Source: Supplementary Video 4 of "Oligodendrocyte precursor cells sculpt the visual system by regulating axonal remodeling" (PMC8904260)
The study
The authors work in living zebrafish larvae, in the optic tectum, the brain area where axons of retinal ganglion cells (RGCs) from the eye branch into arbors. They image oligodendrocyte precursor cells (OPCs) alongside these axons, and test what removing OPCs does to the arbors and to vision.

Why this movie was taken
It is part of the basic description of RGC axons and OPCs in animals with no ablation mentioned. One panel, three colours, as labelled: OPCs green, Tg(olig1:memEYFP), a membrane label in all OPCs; microglia blue, Tg(mfap4:memCerulean), a membrane label; a single RGC axon arbor magenta, isl2b:Gal4 with UAS:mScarlet, given as plasmid DNA so that only few cells are labelled. Live fluorescence imaging of an anaesthetised, agarose-mounted animal, probably confocal. The printed clock (min:sec) runs from 00:00 to 46:31 over 78 frames, so about 36 s apart. The animal's age is not stated for this movie, and no scale bar is visible.

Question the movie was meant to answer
How do the RGC arbor, the OPC processes and the microglia behave over time, and how are they positioned relative to one another?

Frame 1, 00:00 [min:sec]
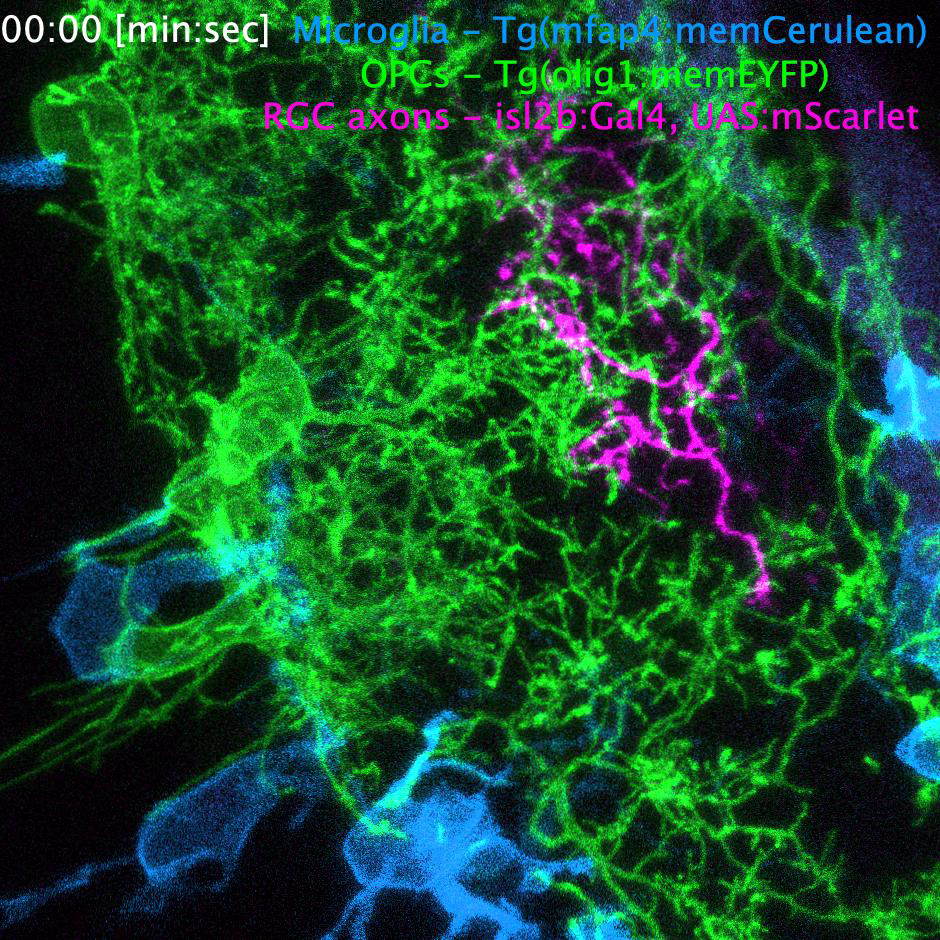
This is the tectal neuropil, where retinal ganglion cell (RGC) axons branch and synapse onto tectal neurons. In developing larvae, known from other work, arbors keep adding and retracting short branches, and synapses and activity help decide which ones stay. OPCs are the precursors of myelinating oligodendrocytes, but their motile processes also fill regions with little myelin, suggesting roles beyond replenishing oligodendrocytes. Microglia survey the tissue and engulf dying cells; in the zebrafish tectum they are mostly rounded and cluster around zones of neurogenesis (PMC8501082). The movie asks which of these glia share the arbor's space, and how all three move.

At the start, OPC somata sit mainly along one margin of the neuropil and send a dense mesh of fine, branched membrane processes into it. The mScarlet-labelled arbor, with several branches and bright swellings that are possibly presynaptic boutons, lies within this mesh. OPC and axon signals overlap at several places, which shows close apposition but, at this resolution, not contact or synapses. Microglial bodies lie at the periphery. One large cell with rounded compartments, probably phagosomes, extends thick processes toward the neuropil, and another bright cell sits on the opposite margin, nearer the arbor. Only faint strands with microglial label lie close to the axon, on the side away from the OPC somata. OPC processes therefore have far more access to this axon now than microglia do. A single frame cannot show whether any of these appositions last.

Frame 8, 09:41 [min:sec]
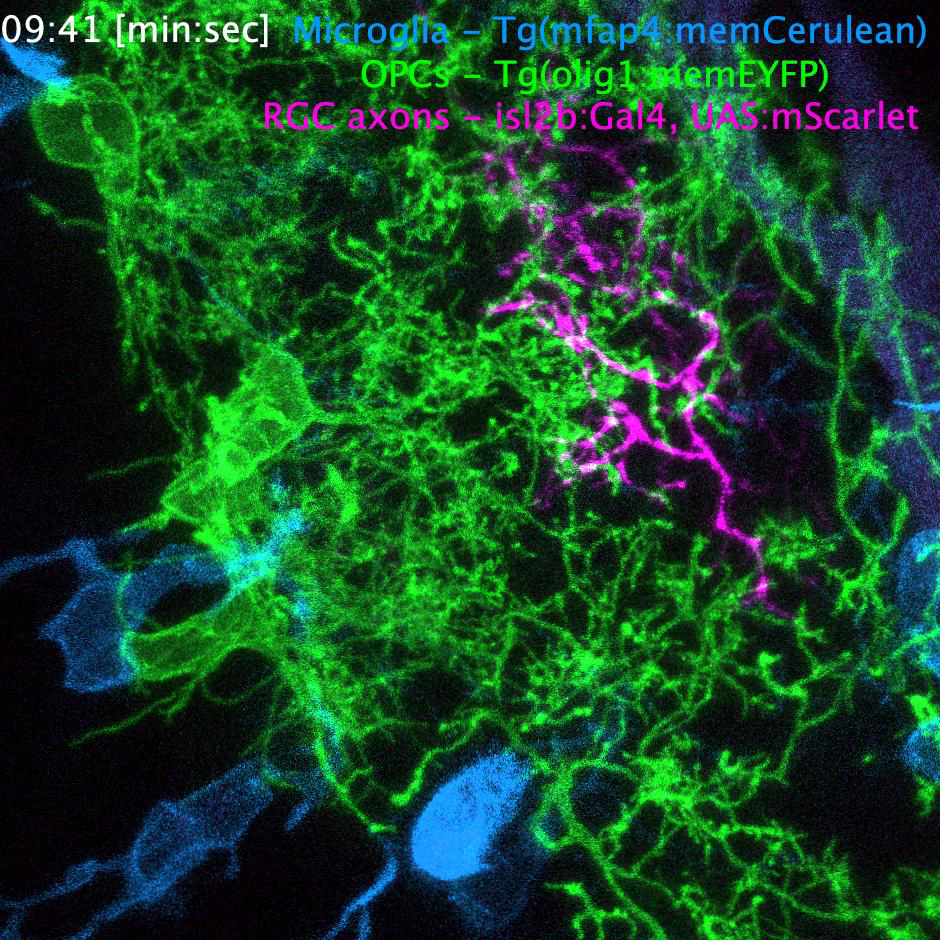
Over these ten minutes the microglia change shape fastest, while the RGC arbor keeps its framework and explores with fine tips. The large microglial cell first thickens its arms toward the neuropil. By about 5 to 7 minutes these arms draw together, and the cell then loses its branches on that side and becomes a compact, smooth oval beside a faint, round microglia-labelled profile. In zebrafish microglia, large branches contain both actin and microtubules (PMC9674339), so rapid cytoskeletal remodelling probably drives this. The converging arms could be closing around material, but no labelled cargo is visible, so simple retraction or a shift in depth is equally possible. An OPC process that overlapped one arm remains after the arm withdraws. The bright microglial cell on the opposite margin, nearest the arbor, also pulls back and is almost out of the field by 09:41. Another microglial cell briefly sends processes across the uppermost OPC soma, then pulls them back.

OPCs retract several long processes outside the neuropil and rearrange fine tips within it, yet their mesh persists around the arbor. The axon's main branches hold, but its lower end sends out a thin process from about 01:23, which is longest at about 7 to 8 minutes and still present at 09:41. No microglial body reaches this arbor, so OPCs remain its main visible glial neighbours.

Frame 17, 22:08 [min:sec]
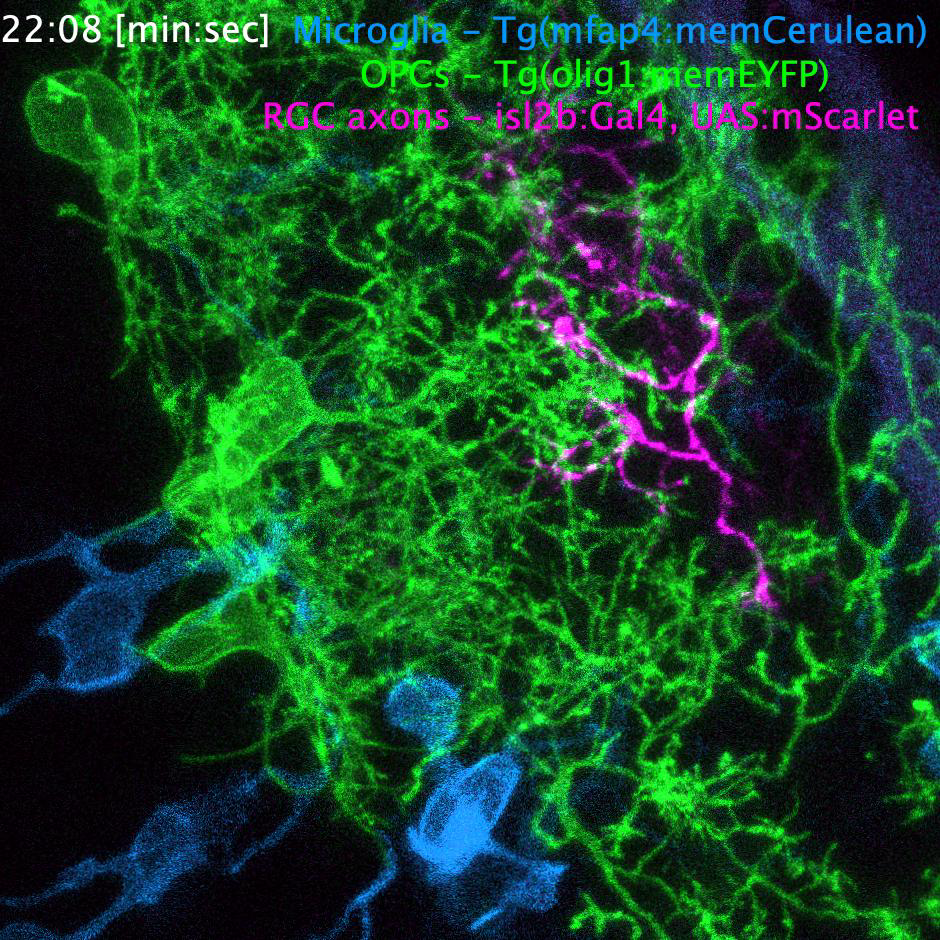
The large microglial cell leaves its compact state and starts probing again, so its rounding was a reversible phase rather than a lasting change. By about 12 minutes it pushes a short protrusion along a neighbouring OPC process, and it also probes away from the neuropil. The first protrusion spreads by 18 minutes, shrinks slightly, and by 22:08 a rounded head on a narrow neck extends past the OPC process into the neuropil edge. In the larval zebrafish brain, microglia form phagosomes at the tips of long branches, and about 40% of such cups abort without engulfing (PMC9674339). This head may be such an attempt, but no labelled cargo shows, and a lamellar probe is equally plausible. The OPC process persists beside it, with no visible sign of being engulfed. Another microglial arm stays interlaced with OPC membranes near their somata throughout.

OPCs withdraw some long outer processes and reshuffle fine tips, while their mesh stays dense around the arbor. The RGC axon withdraws the thin process at its lower end by about 15 minutes, and that end then broadens and bears several short spikes, like a small growth cone. It also shortens or thins one upper twig and sends a very thin process from a lower twig at about 18 to 21 minutes. This remodelling occurs without a bright microglial process nearby, so local microglial engulfment is not evident as its cause.

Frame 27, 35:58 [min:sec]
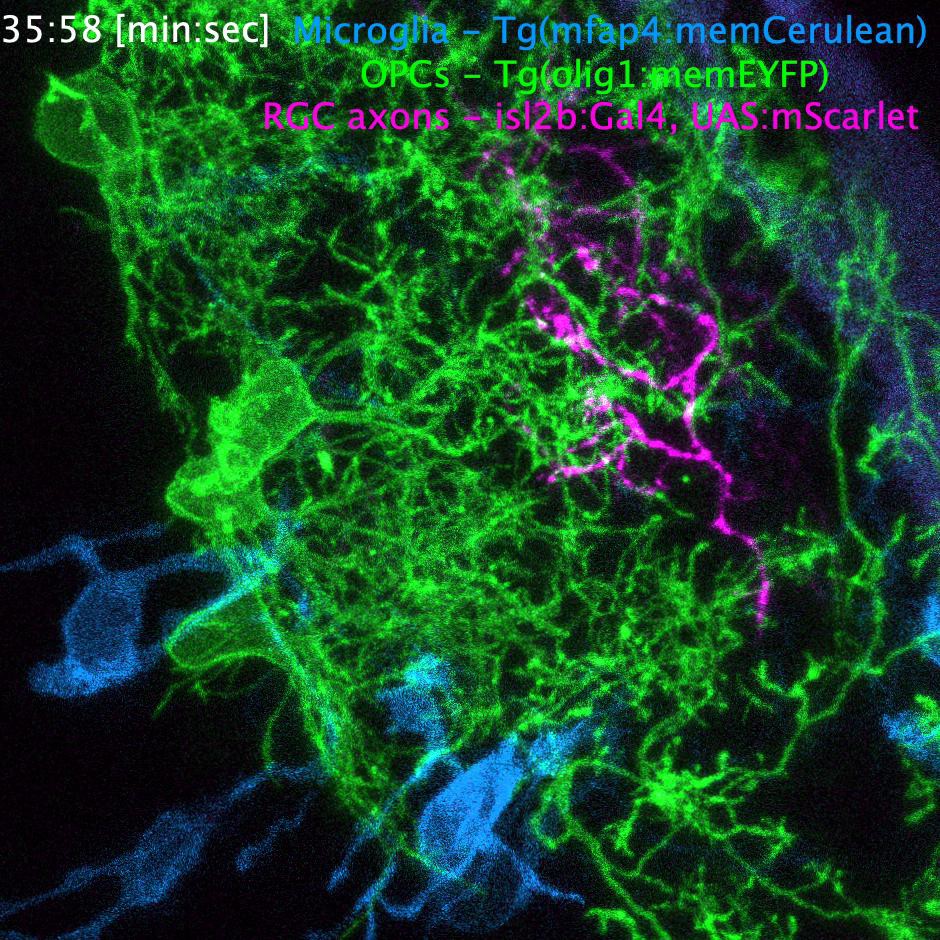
The large microglial cell keeps its rounded head at the neuropil edge for the whole interval and remodels it, so this is sustained local probing. The head shrinks by about 26 minutes, broadens by about 32 minutes with a fine tip entering the OPC mesh, then becomes ragged. A thin side process spans toward the OPC tract around 33 minutes and is largely withdrawn by 35:58, when a second arm spreads into the neuropil edge. Actin-driven protrusion and retraction probably underlie this. OPC and microglial membranes overlap at the head's rim, but OPC processes persist there, and no cargo is visible. The microglial cell beside the pointed OPC keeps an arm along that OPC's soma and meanwhile gathers membrane at its outer pole into a compact lobe.

The RGC axon keeps its main branches. A fine lower twig lengthens around 32–33 minutes and is gone by 35:58, with no bright microglial process beside it, which favours intrinsic exploratory turnover. The swelling at the arbor's lower end narrows and by 35:58 tapers into a thin new process, so its material is probably being drawn into outgrowth. OPC tips rearrange, yet still enmesh the arbor.

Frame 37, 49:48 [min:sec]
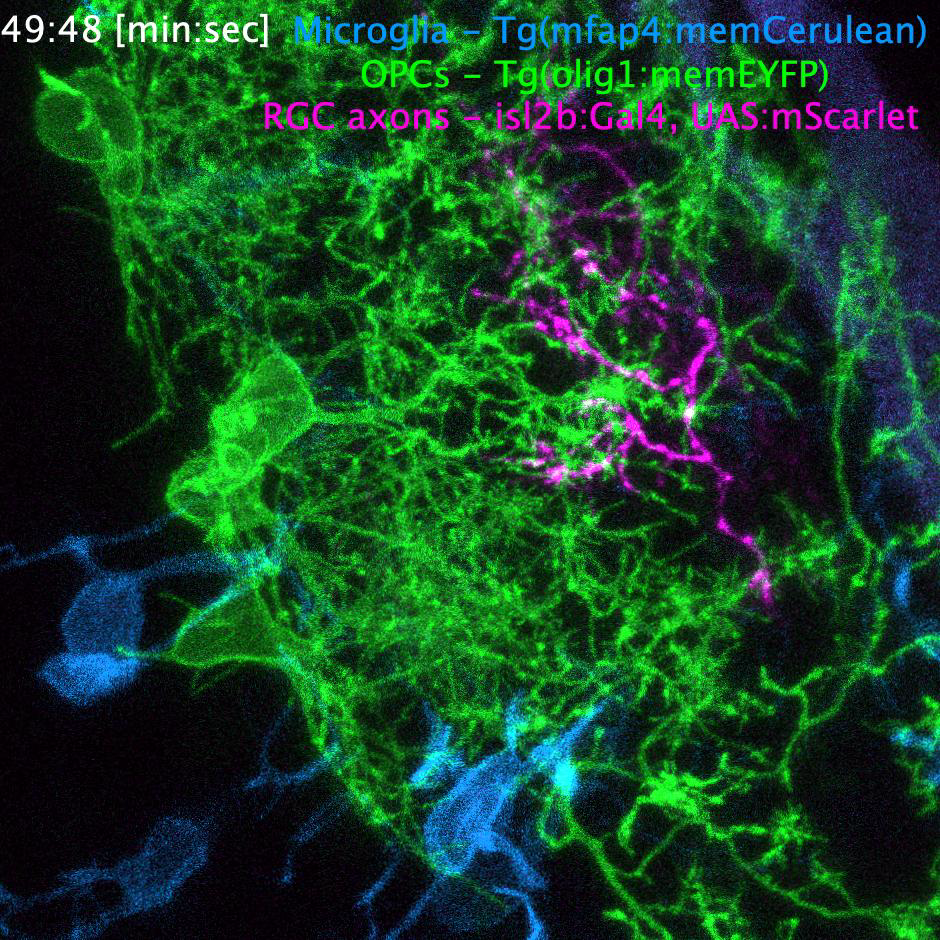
The large microglial cell now trades one probe for others, so the rounded head tracked since 22:08 was long-lived but temporary. The head holds until about 40 minutes, narrows into a column by 45:39, and is largely withdrawn by 49:48. Meanwhile a new short protrusion rises between the two arms. The second arm lengthens, shortens, then re-extends strongly within about a minute and a half before thinning again, leaving a dense patch over an OPC process. Away from the neuropil, another arm curls like a cup around the faint round microglia-labelled profile at about 39–40 minutes, then reopens. Such fast reversals suggest surveillance or an aborted cup; the OPC process persists, so its engulfment is not supported.

The OPC tract withdraws a curved process that had reached another microglial cell's arm, and a thin microglial strand then occupies nearly the same path. The pointed OPC sends a fine process to its neighbouring microglial cell, where signals overlap. Inside the neuropil, OPC processes condense into a dense tuft beside the arbor's central branches, clear by 49:48.

The RGC axon keeps its framework. Its lower end carries a thin extension until about 46 minutes. A short lower twig appears at 47:02 and is gone by 49:48. No bright microglial process lies nearby, again favouring intrinsic turnover.

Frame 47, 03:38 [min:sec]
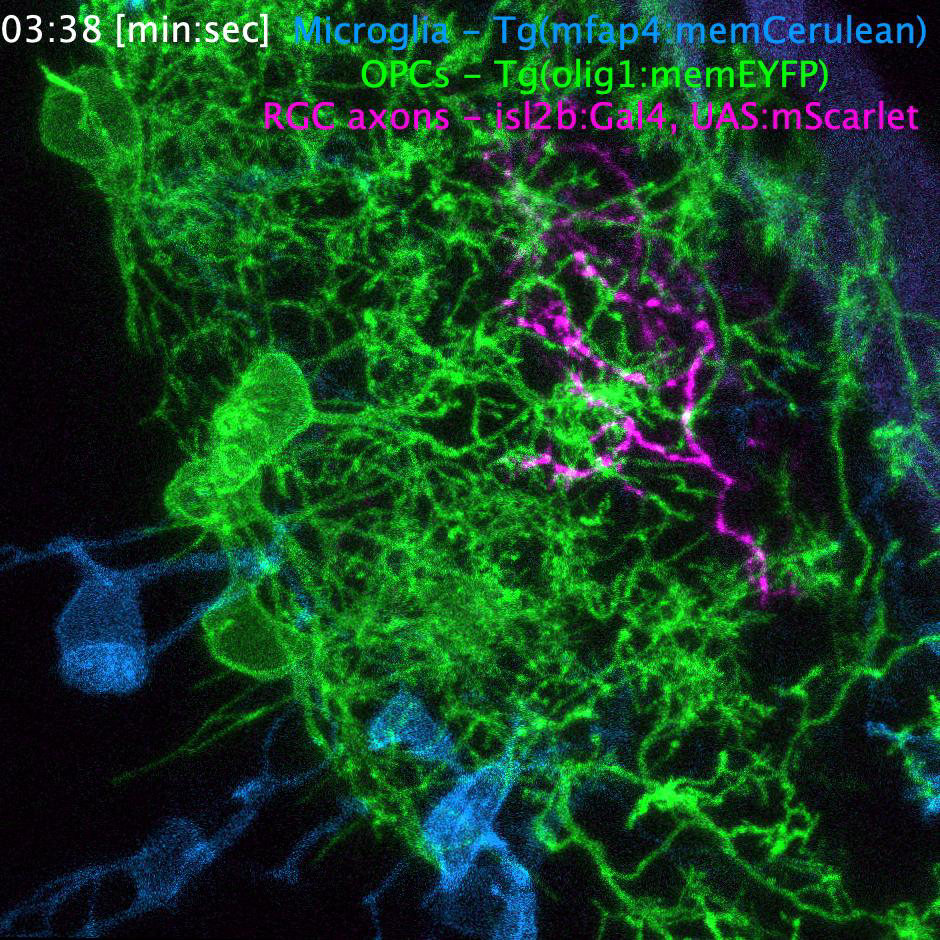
The printed clock has passed the hour, so about 14 minutes elapsed; frames are about 83 s apart, not 36 s. The large microglial cell repeatedly rebuilds its probes at the neuropil edge, so the head's earlier withdrawal was one phase of a cycle. That arm forms a rounded head by 52:34, narrows, fans out at 59:29, thins to a forked tip at 00:52, then broadens again. The second arm shortens to knobs by 56:43, re-extends and thins. Its dense patch disperses while the OPC process beneath persists, further weakening engulfment. Surveillance remains likely.

The OPC beside another microglial cell withdraws its fine process from that cell by about 55 minutes, then pulls in its pointed side and becomes blunter, leaving that cell's arm bridging free space, while fine OPC processes extend outward. Another microglial cell visits the uppermost OPC soma around 59:29–00:52, then largely leaves.

The RGC axon keeps its framework. Its lower end gains a short side twig by 56:43, longest at about 59:29 to 02:15 and shorter by 03:38, beside OPC processes and without bright microglia nearby. A twig of the central branches also lengthens along the dense OPC tuft. Both are consistent with exploratory growth, and neither shows whether the OPCs guide it.

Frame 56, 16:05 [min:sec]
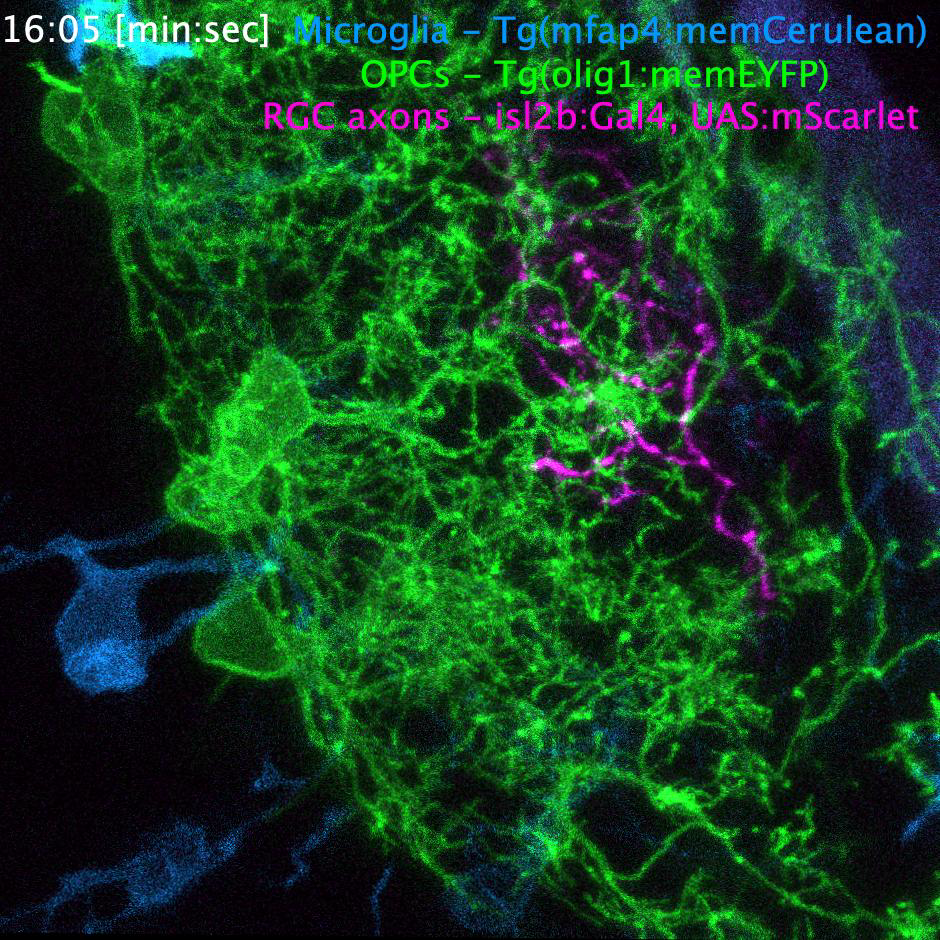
The large microglial cell now ends its long bout of probing and leaves the neuropil edge. By 07:47 its rounded head has become a thin blade on a narrow stalk and the second arm has a bright, flattened tip. At 09:10 the first arm is a small knob while the second is still broad. By 11:56 both arms are gone and the tapered body has drawn back, and at 13:19 a rounded body sits farther out, just before it leaves view. This order suggests retraction followed by migration, probably actomyosin-driven, with movement in depth contributing. The faint round profile that stays behind was beside the cell before. As the microglial cell leaves, the OPC branch that its second arm had overlapped thickens and sprouts short, spiky processes; OPC signal there roughly doubles between about 02:15 and 16:05. OPC membrane may be filling freed space, or the shared timing may be chance or a depth change. Another microglial cell moves in beside the uppermost OPC soma from about 07:47.

OPCs also grow, then withdraw, long outer processes, yet still enmesh the arbor. The RGC axon loses the side twig at its lower end and builds a short, hooked twig on a lower branch. By 16:05 it also extends a thin, beaded central branch past the OPC tuft. The mScarlet signal of the whole arbor fades together at about 04 to 06 minutes, so dimmer upper branches need not mean loss.

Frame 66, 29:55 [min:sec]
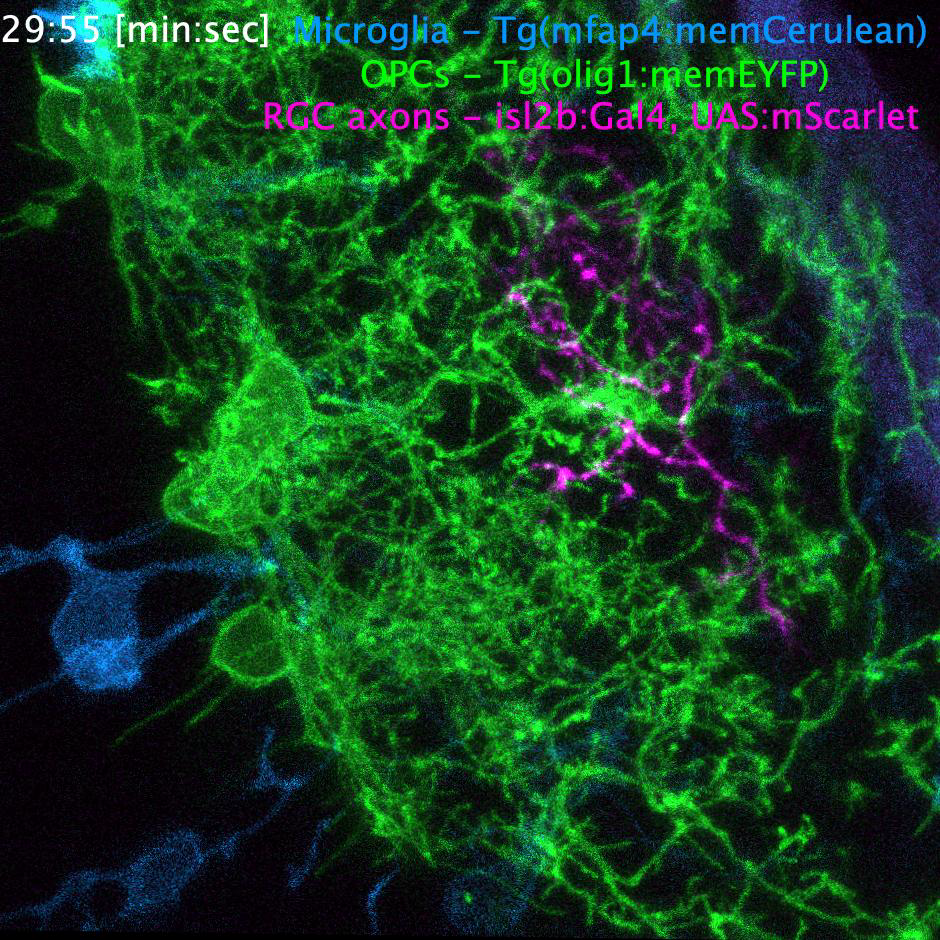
With the large microglial cell still absent from the neuropil edge, OPCs are now the most active remodellers, chiefly on the soma side. The OPC beside the surveying microglial cell draws in its broad, angular body and becomes small and round by about 25 minutes, while thin, straight processes grow outward. This suggests local membrane and actin redistribution, although a change in depth could alter its apparent size. The paired OPCs above extend a branched process outward from about 25 minutes. By 29:55 the uppermost OPC has a knob-tipped process too. The neighbouring microglial cell keeps both inward arms beside these OPCs, with no evident engulfment there. Elsewhere, a spot of OPC label settles within the outline of the faint round microglial profile from about 24:23. It could be engulfed OPC membrane or the tip of an OPC process lying over it, since a thin OPC process crossed there minutes before.

The RGC axon keeps its framework. Its lower end reaches farther from about 23:00 and grows a new side branch from about 25:46, while a lower branch shortens into a swollen tip. The beaded central branch beside the OPC tuft persists. No bright microglial process lies beside these sites, and OPC processes still interlace with the arbor, again consistent with intrinsic turnover.

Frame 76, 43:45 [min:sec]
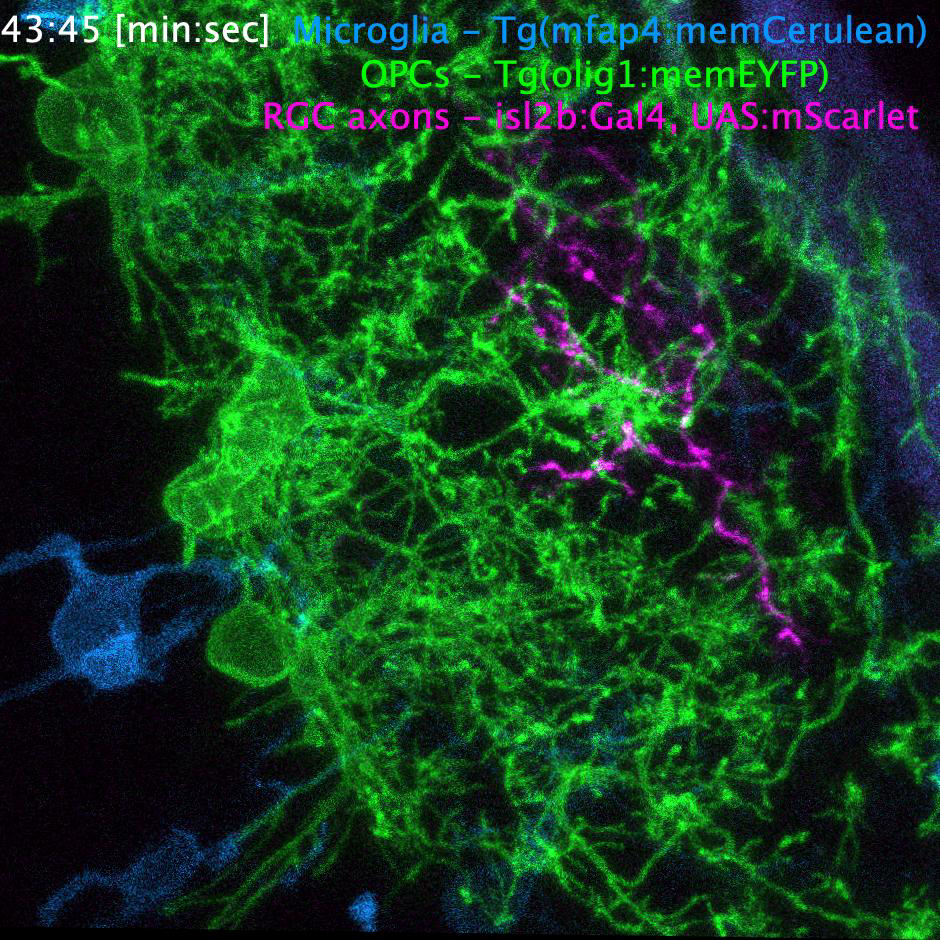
OPCs now regrow long processes outward from the soma-side margin of the neuropil, to about the extent seen at the start of the movie, into territory that a microglial cell is probing at the same time. Long OPC processes are clear by 31:18, and by about 39 minutes several run outward as a loose, nearly parallel bundle that is still present at 43:45. The microglial arm touches the OPC tract's edge by 32:41, thickens and splits around 39:36, then thins to a strand beside the bundle. Both probably reflect cytoskeletal exploration; their shared timing and route could mean mutual guidance, but chance or a common path is equally possible. The OPC processes outlast the thick microglial arm, so their engulfment is again not evident. The spot of OPC label within the faint microglial profile stays in place and brightens, which fits retained material but still does not exclude overlap. Microglial signal beside the uppermost OPC soma largely disappears, while that OPC broadens its knob-tipped process into a branched one.

Inside the neuropil, the OPC tuft beside the arbor's central branches opens into radiating processes, while the thin axon branch alongside it fades and shortens. The RGC axon re-extends the swollen lower branch by 32:41, and its lower end first flares like a growth cone, then becomes more compact. No bright microglial process lies beside these sites.

